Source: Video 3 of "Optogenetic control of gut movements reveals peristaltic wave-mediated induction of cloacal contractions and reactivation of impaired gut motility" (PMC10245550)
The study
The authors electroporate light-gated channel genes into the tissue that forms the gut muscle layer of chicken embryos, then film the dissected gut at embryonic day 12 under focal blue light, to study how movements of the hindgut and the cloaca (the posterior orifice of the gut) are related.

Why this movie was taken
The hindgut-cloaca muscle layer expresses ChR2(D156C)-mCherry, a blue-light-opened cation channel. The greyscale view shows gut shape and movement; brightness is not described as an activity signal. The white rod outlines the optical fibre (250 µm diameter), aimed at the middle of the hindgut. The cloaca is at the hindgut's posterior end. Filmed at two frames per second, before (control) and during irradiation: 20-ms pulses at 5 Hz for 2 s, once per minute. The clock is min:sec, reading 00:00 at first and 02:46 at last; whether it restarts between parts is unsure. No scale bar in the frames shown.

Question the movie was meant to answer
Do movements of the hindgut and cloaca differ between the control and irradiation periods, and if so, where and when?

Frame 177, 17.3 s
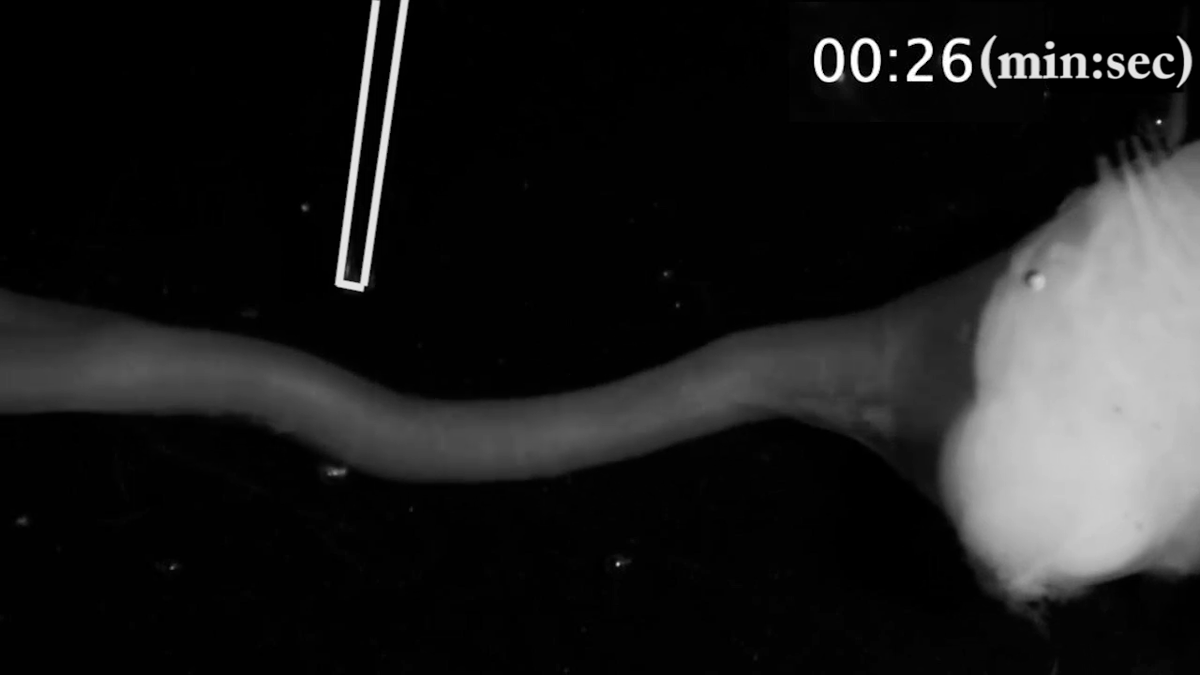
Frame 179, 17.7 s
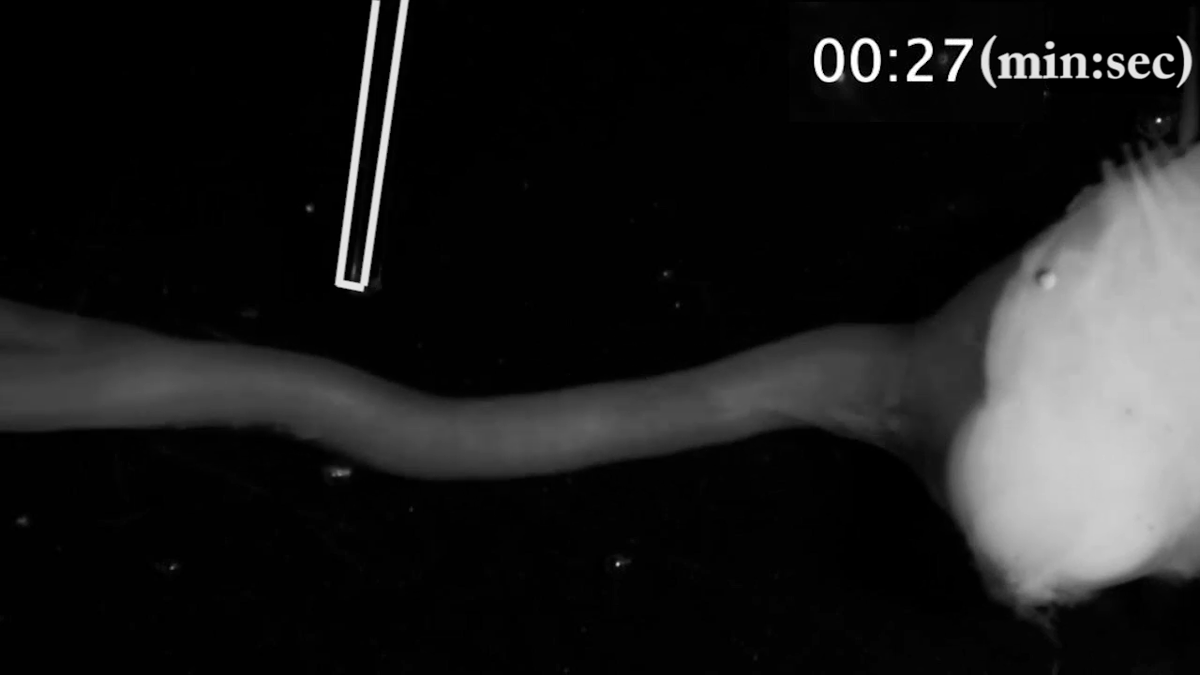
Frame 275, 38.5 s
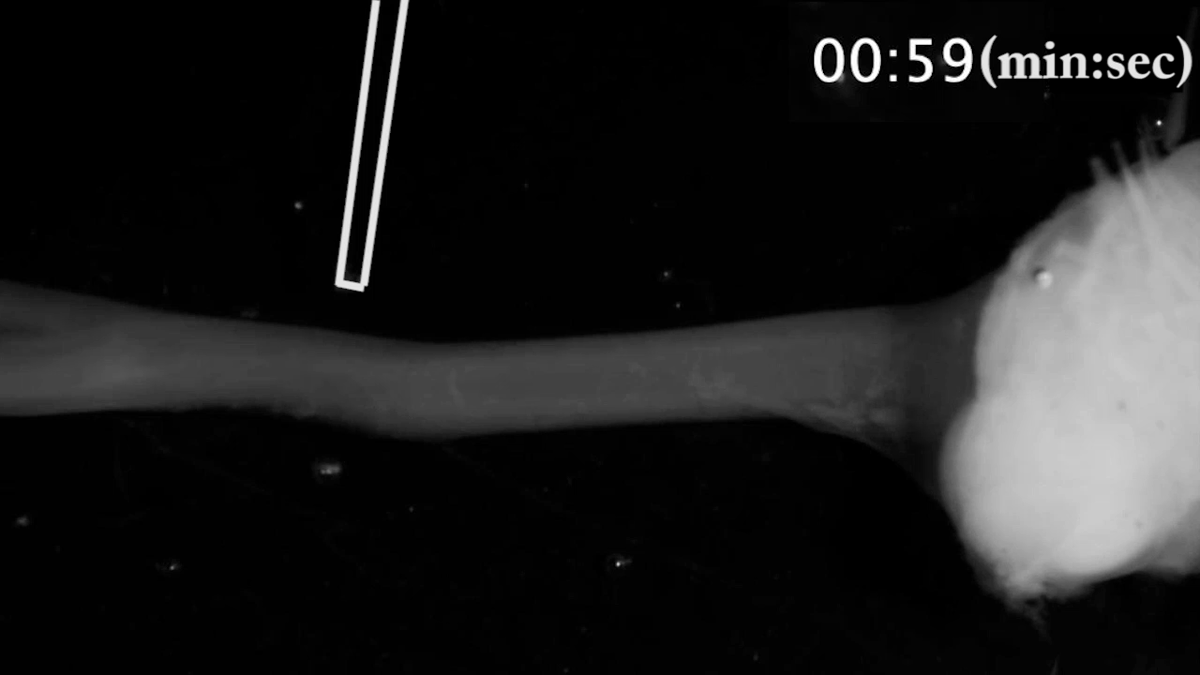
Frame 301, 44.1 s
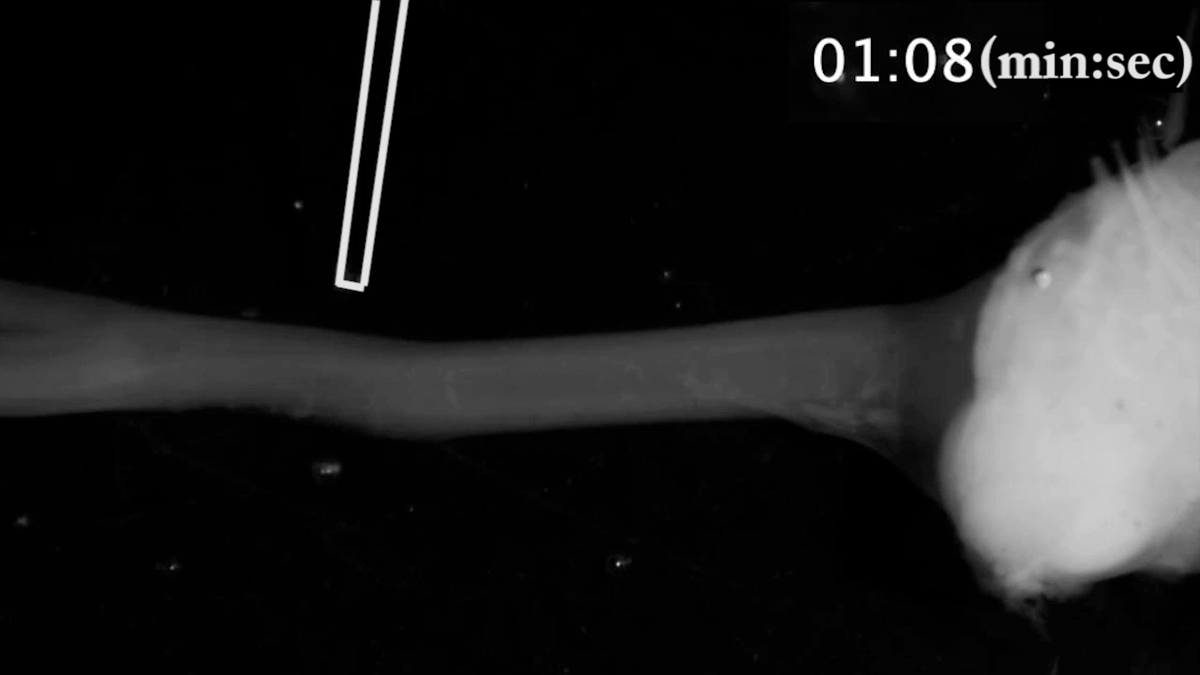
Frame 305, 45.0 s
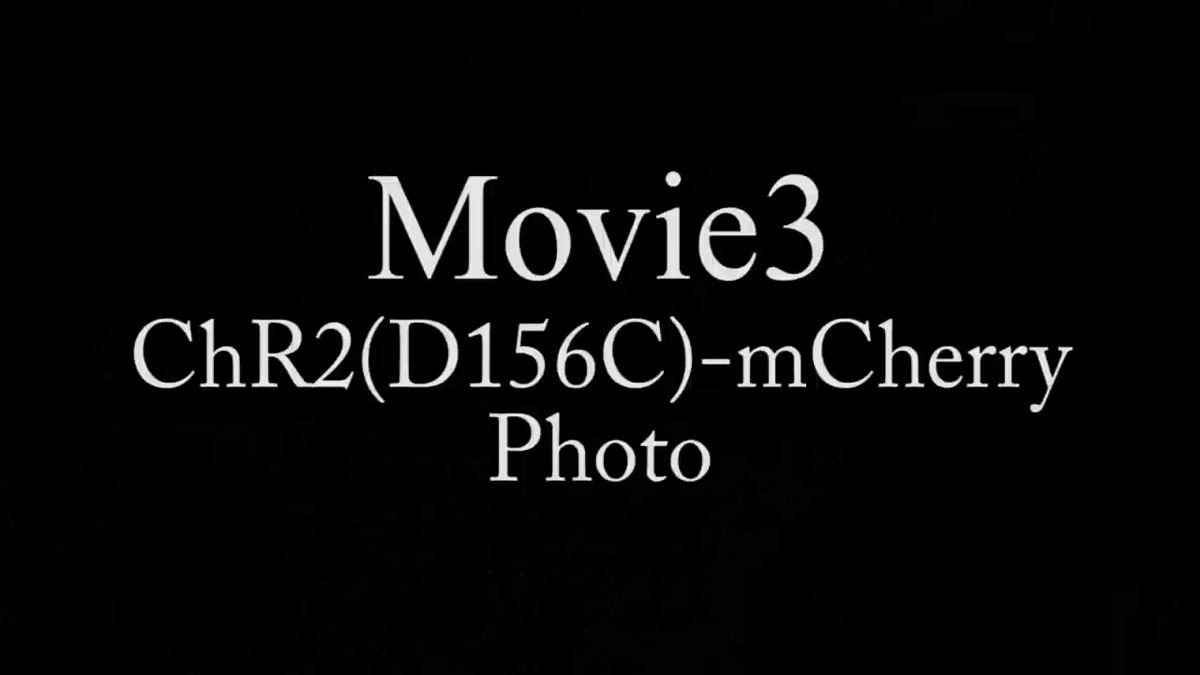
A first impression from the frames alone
A slow hindgut wave becomes an abrupt, apparently all-or-none cloacal closure that drags the whole visible hindgut. In all four events (about 00:27 in the control; about 00:20, 01:21 and 02:22 after light) the flare holds its form until the front arrives. Within about a second both flanks draw in, a dark transverse band appears, the cone shortens and the hindgut slides posteriorly. The final slide is similar each time (about 0.5 to 0.8 mm if the fibre outline is to scale) and is larger distally than far upstream. Closure never occurs between waves or directly at light onset. This coupling is reported for other day 12 guts. Still unexplained is how a front moving at very roughly half a millimetre per second triggers such a synchronous movement. Guesses include strongly coupled or threshold-gated cloacal smooth muscle, local enteric or Remak-nerve circuits, or a reflex in the retained posterior tissue. No cloacal response precedes the wave, which argues against fast nerve conduction straight from the lit site being sufficient.

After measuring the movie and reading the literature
Hindgut wave sets off abrupt cloacal contraction
In one chick embryo gut, all four slow waves filmed reached the end of the hindgut and were followed by a sudden cloacal contraction that tugged the hindgut backwards, as the authors report, but whether that contraction is all-or-none was not tested and other recordings show tugs of different size.

What cannot be settled comes first. All-or-none behaviour needs graded light, and the route from wave to cloaca needs calcium imaging, nerve or gap-junction block, or trimming of tissue. None is in these movies.

What is seen is clear but narrow: one gut, four waves, one spontaneous and three light-evoked. In 4 of 4 the cloaca contracts sharply after the wave reaches it and the hindgut is pulled backwards, by about 0.2-0.35 mm far away and mostly 0.7-1.2 mm nearer the cloaca, while debris stays still (scale inferred). The base is quiet until arrival, about ten seconds after light in 3 of 3 events, so direct light or a fast message from the lit site is not sufficient.

The first reader thought the flare waits and then shuts at once. It does not. Onset of narrowing reaches the base within 0.5 s of the time expected from a constant-speed hindgut wave in 4 of 4 events. Inside the flare the onset moves at near hindgut speed in 3 of 4; the control event is slower and noisier. A later, faster phase follows in 4 of 4. Some measurements disagree: fits to half-closure times are unstable in the control event and in one light event, half-closure near x=840-880 lags by over a second, and slide of the gut contaminates the later width traces. Sampling is 0.67 s.

Abruptness seems to belong to the cloaca. Light on the cloaca pulls the whole hindgut with no prior wave in 2 of 2 pulses of Movie 4, and the paper shows isolated cloacae contracting to light. That the wave's late phase is the same active contraction is inference.

Fixed size is doubtful. The two closures measured in Movie 2 differ about fourfold in pull, 12-15 against 48-53 pixels; a third wave faded before arriving, and Movie 1 was uninformative. For gating, the paper's drawing of this very gut marks seven of nine evoked waves with a cloacal contraction and the last two without, but those waves may have been too weak.

The source reports the coupling, acute contraction and pull, and proposes gap-junction restraint with mechanism unresolved. The 2022 paper reports the same in untreated guts. Only the onset timing, in one gut, was not found in the text read. The finding is essentially in print.

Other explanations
1. Threshold, all-or-none cloacal response: about 0.15. Seen for: four similar slides here; two of nine waves without cloacal line in Fig 2B. Against: two closures of different size in Movie 2. Decisive test, graded light, cannot be run.
2. Same wave merely crossing a wide, freely moving segment, with slide exaggerating speed: about 0.3. For: onset on time in 4 of 4; slide contaminates fixed-position widths. Against: the sudden pull without a wave in Movie 4, 2 of 2.
3. Fast nerve relay from the lit site being sufficient: below 0.05. Against: quiet base for about 10 s in 3 of 3 light events. Local enteric or Remak nerves at the junction are untested.
4. Stretch or reflex through retained posterior tissue: about 0.1, untested. The 2022 paper removed the cloaca with its surrounding tissue and acute contractions ceased, so that tissue alone does not generate them.
5. Drift, splice or direct-light artefact: below 0.02. Debris fixed; the control wave, without light, does the same.
(Probabilities overlap; 1 and 2 are alternatives about different steps.)

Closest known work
PMC8874353 (Shikaya 2022; opened as keyword passages) is nearest. Same: acute cloacal contractions at the end of hindgut waves (95.7% of horizontal lines coupled), hindgut stretched by the pull, loss after separation, proposed electrical relay through gap junctions, weaker and independent contractions at E8. Differs: intrinsic waves only; no flare timing in the passages read.
PMC10245550 (source; opened): same event with light-evoked waves.
Not opened, listed in searches only: PMC5319669 (chick gut kinematics E5-E9) and PMC12373395 (hindgut contractile organoid).
Left as new: only the measured timing in one gut, 4 events, that the base begins to narrow when a constant-speed hindgut wave would reach it and that a faster phase follows.

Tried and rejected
Dense optical-flow tracers (a check returned nothing): mid-hindgut tracers were swept along by the front, so strip matching was used. Half-times alone suggested one synchronous closure; onset times do not. Half-time fits for the control event and, under one rule, E3 were unstable and were replaced by a robust onset fit for all four events; both are reported. The notch at frame 611 first looked like closure ahead of the wave; kymograph and onset times place the front beyond it. Movie 1 pull sizes: matches in the pre-photo event contradict one another, no conclusion. Movie 4 displacement size: matches hit the search limit, only timing used. Movie 2's third wave was dropped as evidence on closure size because it faded early.

